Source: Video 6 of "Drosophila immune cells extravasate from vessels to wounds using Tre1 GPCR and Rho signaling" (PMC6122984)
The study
The authors use a laser to make small wounds in the wing epithelium of living Drosophila pupae and film hemocytes (fly immune cells). At this late pupal stage most hemocytes lie inside the wing veins, through which wing hearts pump hemolymph.

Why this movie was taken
It is part of the basic description of wounds in otherwise normal 75-h APF (after puparium formation) wings, with no gene knockdown. Wounds were about 40 µm across, made in flat epithelium about 40 µm from vein L3. Green is ubiquitous GFP-Moesin (label "ubiGMA"), an actin-binding reporter labelled "epithelium"; red is mCherry-Moesin driven in hemocytes by srp-Gal4. Left panel: both channels; right panel: hemocytes only. The asterisk marks the wound. The vein has no marker of its own. The printed clock runs from 18 to 136 min, taken to be time after wounding, about 2 min per frame (worked out from clock and frame count). Confocal or light-sheet imaging; which one is not stated for this movie. Scale bar length is not given.

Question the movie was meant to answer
How do hemocytes behave, in position, shape and movement, after a nearby epithelial wound?

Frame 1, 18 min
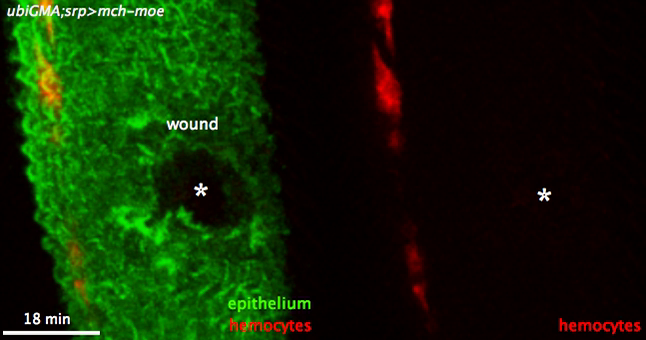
The pupal wing consists of two thin epithelial sheets lying back to back, with veins left between them as hemolymph channels. Wing hearts draw hemolymph through these veins, and at this age it carries most of the wing's hemocytes, the macrophage-like cells that engulf debris and microbes. A laser wound about 40 µm from L3 therefore poses a problem: damage signals must reach hemocytes confined in the vein, and the cells must stop, adhere and squeeze out between the sheets to reach the damage. In fly embryos, calcium-triggered hydrogen peroxide from wounded epithelium helps draw hemocytes in; whether that operates here is not shown.

At 18 min the wound is open, a gap in the GFP-Moesin-labelled epithelium. Actin-rich patches lie near its margin, mostly on the vein side, probably cells reorganising their cortex or damaged material, but no continuous actin cable is evident. The mCherry-Moesin hemocytes remain in a single file of elongated cells and clusters, presumably marking L3, with a sparsely occupied stretch nearest the wound. None has clearly entered the tissue between, and no protrusion toward the wound is resolved. Recruitment has not visibly begun, though one frame cannot tell adherent cells from flowing ones.

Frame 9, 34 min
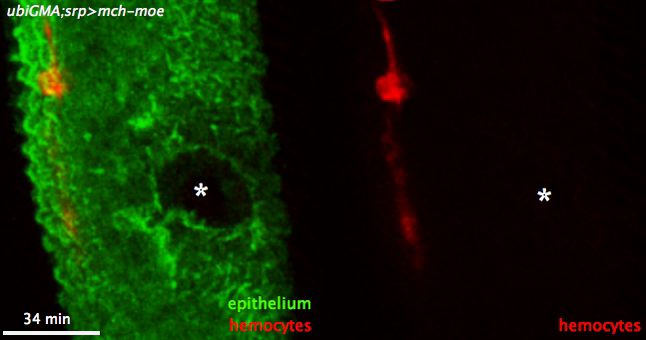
The hemocytes are travelling along the vein but not leaving it. Cells move into the sparse stretch beside the wound by 24 min, and a compact one holds there until about 28 min before dimming or leaving focus, while others pass out of view farther along. If it is the same cell, a bright hemocyte then advances from 26 to 34 min at roughly 3 µm/min on average, scaled to the wound, in steps with a pause at 30–32 min. It ends rounded, with a long thin process behind it. That pace and shape suggest adhesion and crawling against the vein wall, since freely carried cells should move much faster. Cells move both toward and past the wound's level, so attraction to it is not established.

The epithelium has drawn a thin GFP-Moesin line around much of the wound margin, probably cortical actin assembling into a contractile cable. The gap has shrunk by only about a tenth, so any tension is producing little visible closure yet.

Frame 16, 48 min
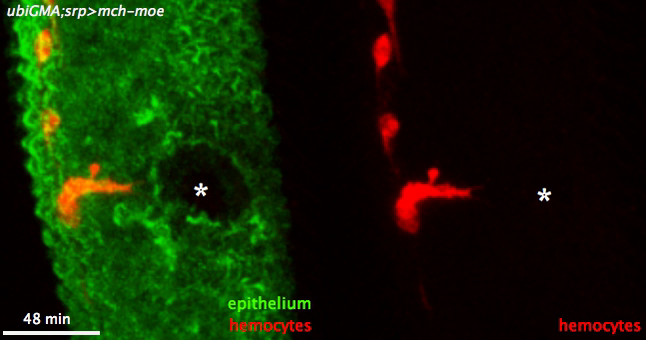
A hemocyte at the wound's level begins leaving the vein. At 38 min the mCherry-Moesin cells are still confined to the file. By 40 min one cell, or a tight pair, has bent sideways and put a tapered arm into the tissue between vein and wound. The arm lengthens a little, pauses from 42 to 44 min, branches at its tip by 46 min, and by 48 min lies within roughly 10 µm of the margin, having advanced at nearly 3 µm/min since the pause.

The bulk of the cell stays in the vein, so this is still partial exit. Probably actin polymerisation drives the front through a narrow gap between the wing's epithelial sheets, with the body to be hauled after it. The side knob may be another protrusion or a bleb.

Exit directly opposite the wound, aimed at it, now favours attraction over random wandering, though this is one event. Neighbouring hemocytes stay in the vein, shifting along it, and the wound remains open.

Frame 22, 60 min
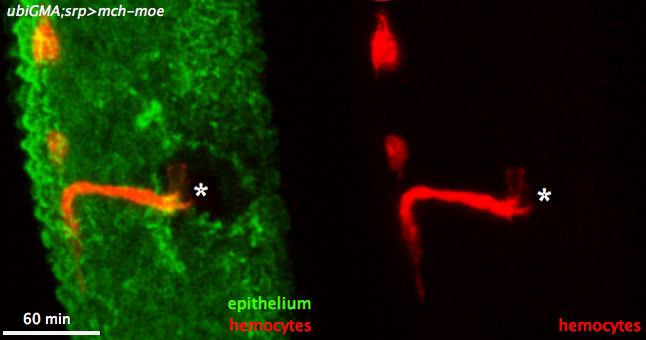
The hemocyte has reached the wound and is beginning to haul its body out of the vein after its front. From 50 to 54 min the arm's tip frays into a forked fan at the margin, and the earlier side knob disappears. A faint mCherry-Moesin veil, probably a thin lamellipodium, crosses the edge by 56 min; at 60 min the front lies roughly 15 µm inside the gap, having averaged about 2 µm/min. Strong GFP-Moesin overlap near the front suggests actin concentrated there, though epithelium may contribute.

From 56 min the bulky portion left in the vein thins while the arm stays thick, so cell contents are probably being drawn forward. At the same time its tail stretches roughly 25 µm farther down the vein. A rear that simply contracts should not lengthen, so the tail is probably held by adhesion and pulled thin, or dragged along by hemolymph. The narrow, bent shape fits squeezing through a tight space.

Another hemocyte moves along the vein to just short of the exit by 56 min, then stays there without leaving. Whether it is attracted is unclear. The wound remains open.

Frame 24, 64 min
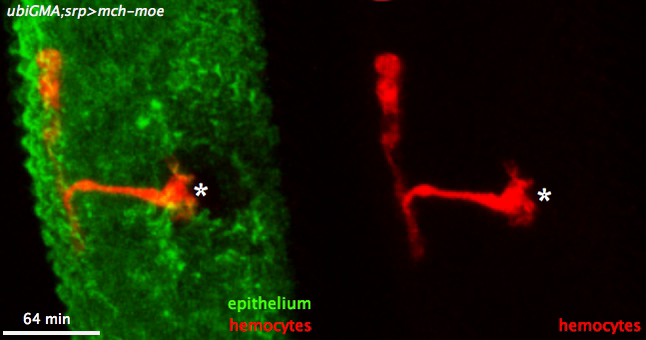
The first hemocyte is shifting from squeezing through tissue to spreading on the wound, with its contents gathering at the front. Its tip hardly advances between 60 and 64 min; instead it widens into a ragged fan along the vein-side margin, and the faint mCherry-Moesin veil gives way to denser, branched protrusions. Meanwhile the arm thins and the tail in the vein shortens by roughly 20 µm, mostly after 62 min. Forward flow of cytoplasm, with rear detachment and contraction, probably explains both. Spreading would let a macrophage grip the margin and probe debris, but no engulfment is resolved.

In the vein, the hemocyte waiting near the exit dims and loses its compact shape by 62 min, while brighter cells close in behind. By 64 min a thin process from this group reaches the first cell's bend. It may be following the same route or signal, but contact is not proven and no second cell has left. The epithelial gap stays open.

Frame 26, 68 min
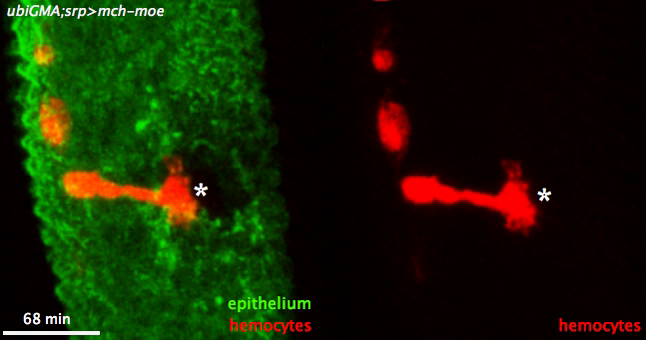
The vein is letting a bulky hemocyte body out toward the wound, possibly belonging to a second cell on the first one's route. At 66 min the thin tail beyond the exit has gone and a thick, bright knob sits at the bend; by 68 min the knob has turned out of the vein and lies in line with the arm, whose rear half has thickened.

Tail recoil could supply some of this material, but the tail looked too slender and faint to supply it all: mCherry-Moesin signal in arm and tail together rises by more than a third from 64 to 68 min. The process that reached the bend at 64 min has also disappeared, along with the dim body above it, so that cell may have poured forward into the exit, or drawn back to join its neighbours. The signal also rose while the first arm emerged, so a brightness gain does not by itself prove a second cell. Touching mCherry-Moesin cells cannot be separated here, so the single-cell reading of the earlier tail shortening is less secure.

The front stays spread on the margin, ragged but barely advancing, consistent with anchorage. Another hemocyte, compact and oval, moves down the vein to just short of the exit. The wound remains open.

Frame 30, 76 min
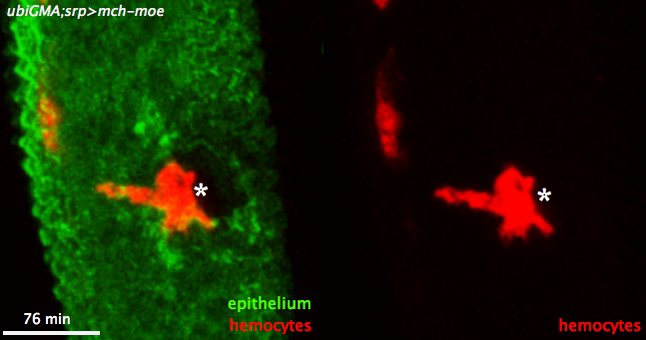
The hemocyte mass completes its exit from the vein. Its bulky rear stays lodged at the exit until 72 min, while the front grips and spreads on the wound margin. By 74 min it has released, and the trailing end then moves forward at roughly 4–5 µm/min, faster than the original arm advanced. By 76 min a ragged stalk about 20 µm long still trails behind, and most of the body is concentrated at the wound.

This hold-then-release pattern suggests that the rear, possibly including the nucleus, was held at a tight exit or by adhesion until it was pulled free. In other wings at this stage, hemocytes lacking the receptor Tre1 leave their tails stuck to the vein wall, and Rho-driven release of adhesions is proposed to free them [PMC13694715]; Rho and myosin are not reported here. Meanwhile the front thickens and extends a blunt arm along the margin, probably driven by actin. A small dark spot in the body could be a vacuole or a gap between folds. One cell or two remains unresolved.

Vein hemocytes come close to the exit from 70 to 74 min, some faint material extending past it, but none follows. By 76 min the nearest lies short of it, so an open route is not enough to recruit every passing cell. The wound stays open.

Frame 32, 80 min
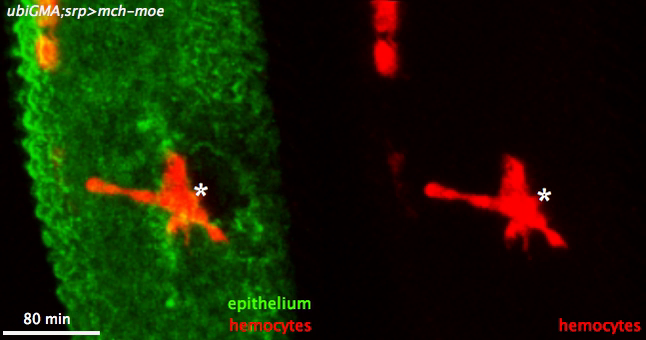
The hemocyte at the wound is changing from travelling to spreading along several arms. From 76 to 80 min its compact body stretches along the vein-side margin: one arm lengthens by roughly 7 µm around the edge, a broader one extends about 4 µm the opposite way, and short spikes persist between them. Actin-driven protrusion with grip on the margin probably flattens the cell there. The dark spot is gone by 78 min, favouring a gap between folds over a lasting vacuole.

The stalk is not simply retracting: it smooths, then reaches about 4 µm back toward the vein, ending in a rounded knob ahead of a thinner waist. Returning cytoplasm, a rear protrusion or a second cell could explain this.

Vein hemocytes withdraw from the exit. One rounds up by 78 min and is gone from that spot by 80 min, perhaps detached and carried away by hemolymph, or out of focus. Only faint mCherry-Moesin material remains near the exit, and no further cell leaves. The far half of the wound stays open.

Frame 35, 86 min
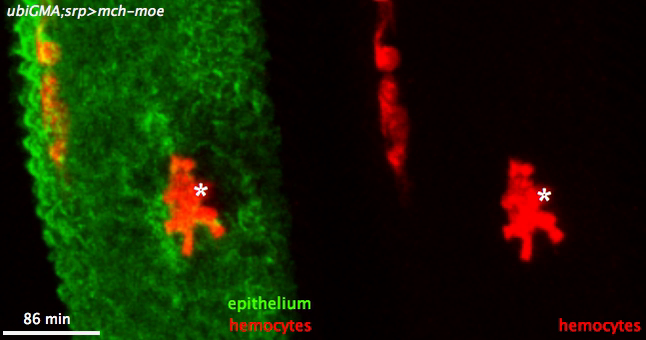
The hemocyte at the wound gives up its last link toward the vein and becomes fully resident at the margin. By 82 min its rear knob has edged another 2 µm toward the vein and rounded up, joined only by a thread. By 84 min the knob is gone and only a short spike remains, which is absorbed by 86 min. The tip shift, roughly 20 µm in 2 min, is several times faster than crawling, so an adhered tail may have let go and recoiled. But the main body gains only about a fifth of the mCherry-Moesin signal that vanishes, although its brightness partly hides gains. Rounding, a thinning neck and movement toward the vein fit equally well with a fragment pinching off, or a second cell parting from the first and going back into the vein.

The body broadens as the stalk disappears. The arm along the margin shrinks to a thin spike at 84 min, then blunt lobes replace it by 86 min, suggesting that protrusions turn over while the cell holds its place.

Vein hemocytes refill the stretch near the exit, elongating down the vein, but none leaves. The wound is still open, but its exposed far part is starting to fill with GFP-Moesin signal from the edge inward, a first sign that the epithelium is closing in.

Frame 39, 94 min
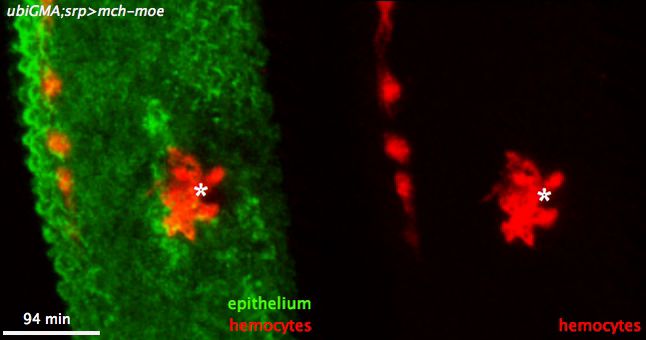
The hemocyte stays anchored at the wound and continually rebuilds its edge, probing the gap without leaving its post, while the epithelium advances from the far side. The blunt arms at one end thin into spikes by 88 min. One tapers out along the margin by 90 min and retracts into a blunt lobe by 92 min. Meanwhile faint mCherry-Moesin material appears on the wound-facing side, and by 94 min a thick arm roughly 10 µm long projects there. As in the earlier arrival, a thin actin-rich lamella may precede a thicker arm filled with cytoplasm.

The body near this arm becomes lacy with dark holes at 94 min, and a fine spike points back toward the vein. The holes could be membrane ruffles, gaps between protrusions or engulfment vacuoles; no debris is seen being taken in.

In the vein, the packed column breaks into separate cells that shift in both directions. One reaches the wound's level by 90 min and lingers there without leaving, so proximity still does not ensure exit.

GFP-Moesin signal spreads into the exposed far part of the gap, from about a third of the surrounding level at 86 min to over half by 94 min, beyond the hemocyte's outline. Epithelium is probably moving in from the far edge, by contraction or crawling. An opening remains beside the hemocyte.

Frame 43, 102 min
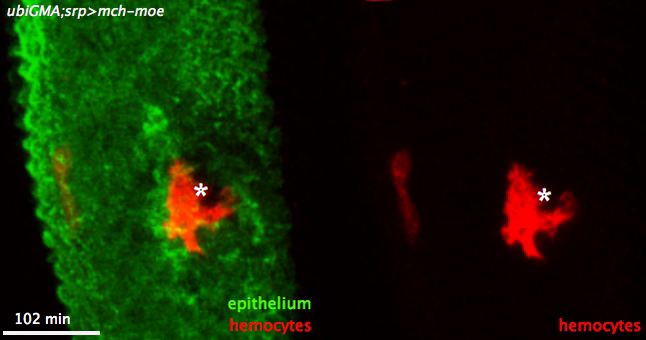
The hemocyte at the wound swaps one probing arm for another and reaches across what is left of the gap. Its thick arm holds until 96 min, thins by 98 min, is a faint remnant by 100 min and has gone by 102 min. Meanwhile, a neighbouring arm frays at its tip and then lengthens by roughly 8 µm, meeting the far margin. Actin assembly has probably shifted to the arm with better grip. Its tip ends in a faint loop, perhaps a ruffle or a phagocytic cup, but no cargo is visible. The spike toward the vein is absorbed, and the lacy body fills in by 98 min. Small holes linger to 100 min, so gaps between folds explain most of them better than vacuoles.

In the vein, hemocytes move down past the wound's level, leaving one faint, elongated cell by 102 min. The wound hemocyte stays bright, so general bleaching cannot explain the loss; departure or a focus shift could. No second exit is seen.

The far margin has come in to meet the arm, about 10 µm inside its early position, while tissue on one side of the wound has also been drawn toward it. This convergence supports real epithelial closure rather than mere hiding by the hemocyte. A small opening persists between the cell's arms.

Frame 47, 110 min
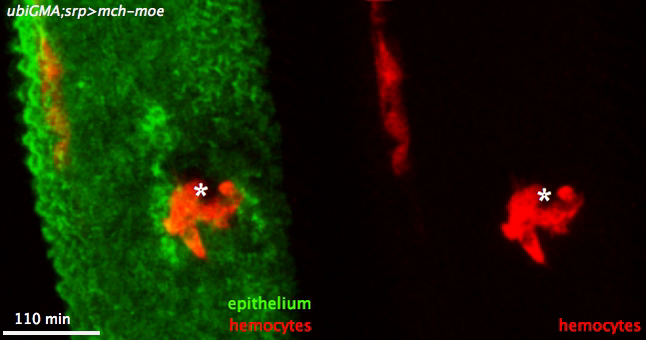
The hemocyte at the wound shifts its material around the margin and keeps its hold across the gap. The faint loop on its far arm is gone by 104 min, so a passing ruffle fits better than a lasting phagocytic cup. By 106 min a small knob appears near the same tip; by 110 min it is a rounded lobe about 6 µm across. It looks filled rather than ring-shaped, suggesting a swelling protrusion or a slow bleb more than engulfed cargo. The arm itself reaches a few µm farther. Meanwhile the peak along the vein-side margin tapers at 106 min, shrinks to a spike and is drawn in by 110 min, and the opposite leg thickens. Contraction probably pushes cytoplasm into the arms that remain attached.

In the vein, more hemocytes appear by 106–108 min and pack into a column by 110 min. Its leading end lies farther back from the wound's level than the cell seen at 106 min, so these cells are not gathering at the exit. No second exit is seen.

Where the peak withdraws, it uncovers a dark space without GFP-Moesin, so the wound is not sealed; the hemocyte had been covering part of what remains open.

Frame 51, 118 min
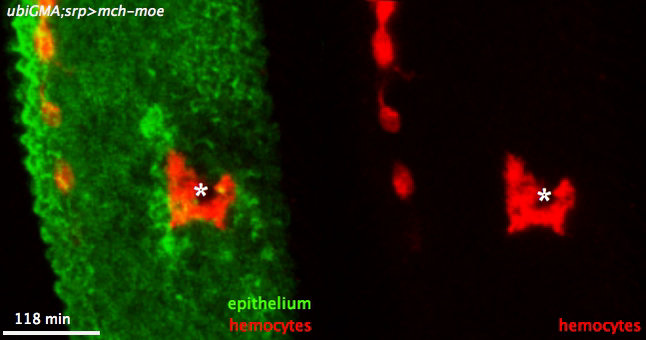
The hemocyte at the wound redistributes its arms again, drawing in the leg that points away from the gap and growing along the vein-side margin. The leg shortens from 112 min while a hole at its base, already faint at 104–106 min, widens; by 116 min the leg has been absorbed into a flatter, four-cornered body and the hole has largely closed. Between 110 and 116 min the opposite peak lengthens by roughly 13 µm, then blunts by 118 min. Contraction of one arm probably feeds cytoplasm into another.

On the far arm, the rounded lobe develops a dark centre and looks ring-like at 112–116 min, which weakens my filled-bleb reading. A curled ruffle or phagocytic cup fits better, but the ring is replaced by a blunt arm at 118 min, with no cargo clearly identified.

In the vein, the column separates into individual hemocytes, one oval cell lying at the wound's level at 118 min. A fine process reaches sideways from another cell farther up, perhaps probing the vein wall, but no second exit is seen.

The epithelium beyond the far arm now carries full GFP-Moesin signal on one side and roughly half on the other, so most of the opening still left lies between the hemocyte's arms and beneath it.

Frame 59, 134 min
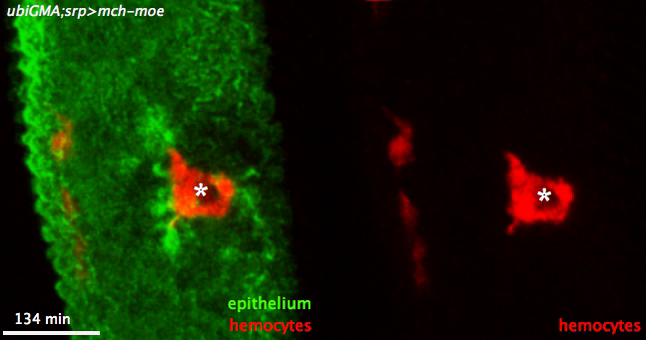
The hemocyte at the wound consolidates from an open, many-armed shape into a more compact patch across what remains of the gap. The notch between its vein-side peak and far arm fills from 124 min, and by 128 min mCherry-Moesin spans it. The spread legs then shrink, leaving one tapered peak and a fine spike by 134 min, with a dimmer centre inside a bright rim. Arms probably merged through a thin actin-rich sheet, leaving a thinner or folded middle. Small round holes at 120–124 min could be vacuoles or folds; they do not last, so engulfment stays unproven.

In the vein, the sideways process seen at 118 min is gone by 120 min, so it was only a brief probe. Hemocytes return toward the wound's level by 124 min, then most leave view by 132 min; a few dim cells remain. One nearly 50 µm past the wound's level sends a thin process sideways into the neighbouring tissue at 124 min, thickens it to well over 10 µm by 126 min, and has vanished by 128 min. This resembles the start of an exit but is not aimed at the wound and is not completed. 

The hemocyte covers nearly all of the opening still left, and GFP-Moesin tissue surrounds it, so the epithelium has closed much of the gap. Whether the covered part is sealed cannot be seen.

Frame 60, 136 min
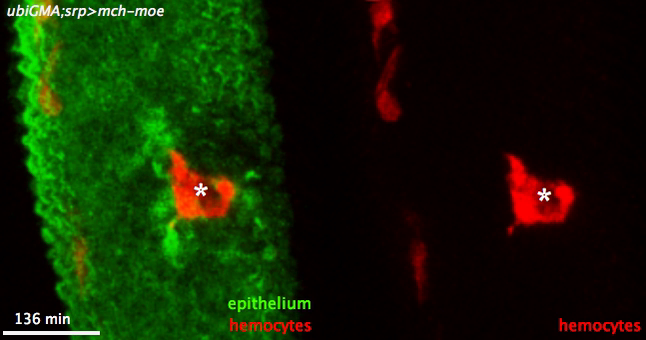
The hemocyte at the wound holds its post. Its tapered peak, fine spike and bright rim around a dimmer centre barely change in 2 min, so the compact form is at least briefly stable. The persistent centre fits a thin or folded region, though a large vacuole cannot be excluded.

The vein population keeps turning over. The rounded hemocyte near the wound's level is gone from that spot, and one with a long process lies roughly 20 µm farther up the vein. If it is the same cell, it moved at about 10 µm/min, faster than the earlier crawling, so flow or replacement by another cell is more likely. A brighter hemocyte enters behind it, while the slender cell past the wound shifts slightly farther away. None leaves the vein.

Over the movie, one clear exit delivers a hemocyte, possibly two, which stays and remodels at the wound while many others pass nearby. Meanwhile the epithelial gap, open and dark for the first hour, has been largely filled by GFP-Moesin tissue drawn in around the hemocyte. Local attraction is likely but selective; the signal remains unidentified. Neither engulfment nor complete epithelial closure is shown, nor whether the hemocyte helps the gap to close.

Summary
The pupal wing is two thin epithelial sheets with hemolymph-filled veins between them, so a hemocyte must leave a vein and squeeze through tissue to reach a wound. From 18 to 38 min, mCherry-Moesin hemocytes stayed in file, presumably in L3, moving along it. By 40 min one had bent sideways directly opposite the wound. Its arm reached the margin by 50–54 min at 2–3 µm/min, probably driven by actin. The front then spread and gripped while the rear stayed in the vein, its tail first stretching, then drawing in. A bulky body turned out at 66–68 min, possibly a second cell on the same route, and the rear came free by 74–76 min. The last trailing knob vanished between 82 and 84 min, by recoil, pinching off or return to the vein. The hemocyte then stayed at the wound, exchanging arms, reaching across the gap and compacting by 134–136 min. Vein hemocytes kept turning over, with no further completed exit. The epithelial gap shrank only slightly before about 60 min; from about 80 min GFP-Moesin tissue filled most of the part not covered by the hemocyte. Complete closure beneath the cell was not shown.

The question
The movie answers this partly. Position: most hemocytes stay in the vein, but one, possibly two, leaves beside the wound and settles there (64, 80 and 136 min). Shape: the exiting cell is a long, bent arm with a fanned front at 64 min, multi-armed at 80 min, lobed at 110 min and compact at 136 min. Movement: slow directed advance, rear release, then residence with active remodelling. Exit aimed at the wound suggests local attraction, but this is one route in one wing, with no unwounded control or pre-wound frames. It does not show the signal, typical recruitment numbers (another wing from this study has several hemocytes outside the vein), engulfment, or whether the hemocyte affects the closure seen around it.

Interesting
1. Many hemocytes pass or pause beside the wound, yet only one clear exit occurs. One cell far past the wound briefly reached out sideways (124–126 min) and failed. Exit may require an adhesive state, a rare gap in the vein wall or a brief signal; the first cell might also suppress others. The selectivity is clear here, its cause unknown. Repeat wounds with vein-wall and adhesion markers, and ablate the first arrival.

2. The rear lags about 20 min behind the front, then releases quickly. The nucleus may limit passage, adhesion may hold the tail, or a second cell may have followed the first. In the same system, hemocytes lacking Tre1 leave tails stuck to the vein, and Rho-driven de-adhesion is proposed [PMC13694715]. The delay is well supported, the cause is not. Label nuclei and adhesions, photoconvert single hemocytes, and reduce Rho, myosin or lamin in hemocytes.

3. The epithelium fills the exposed gap mainly after the hemocyte has settled (about 80–95 min). Arrival may help closure, or the timing may be coincidence; one wing cannot tell. Compare closure in wings without hemocytes, imaging both epithelial sheets.

4. The wound hemocyte forms a ring-like tip (112–116 min) and later a dim centre inside a bright rim (134–136 min). These could be phagocytic cups or vacuoles, or merely folds; my confidence in engulfment is low. Image in three dimensions with membrane, phagosome-acidification and epithelial-debris markers.

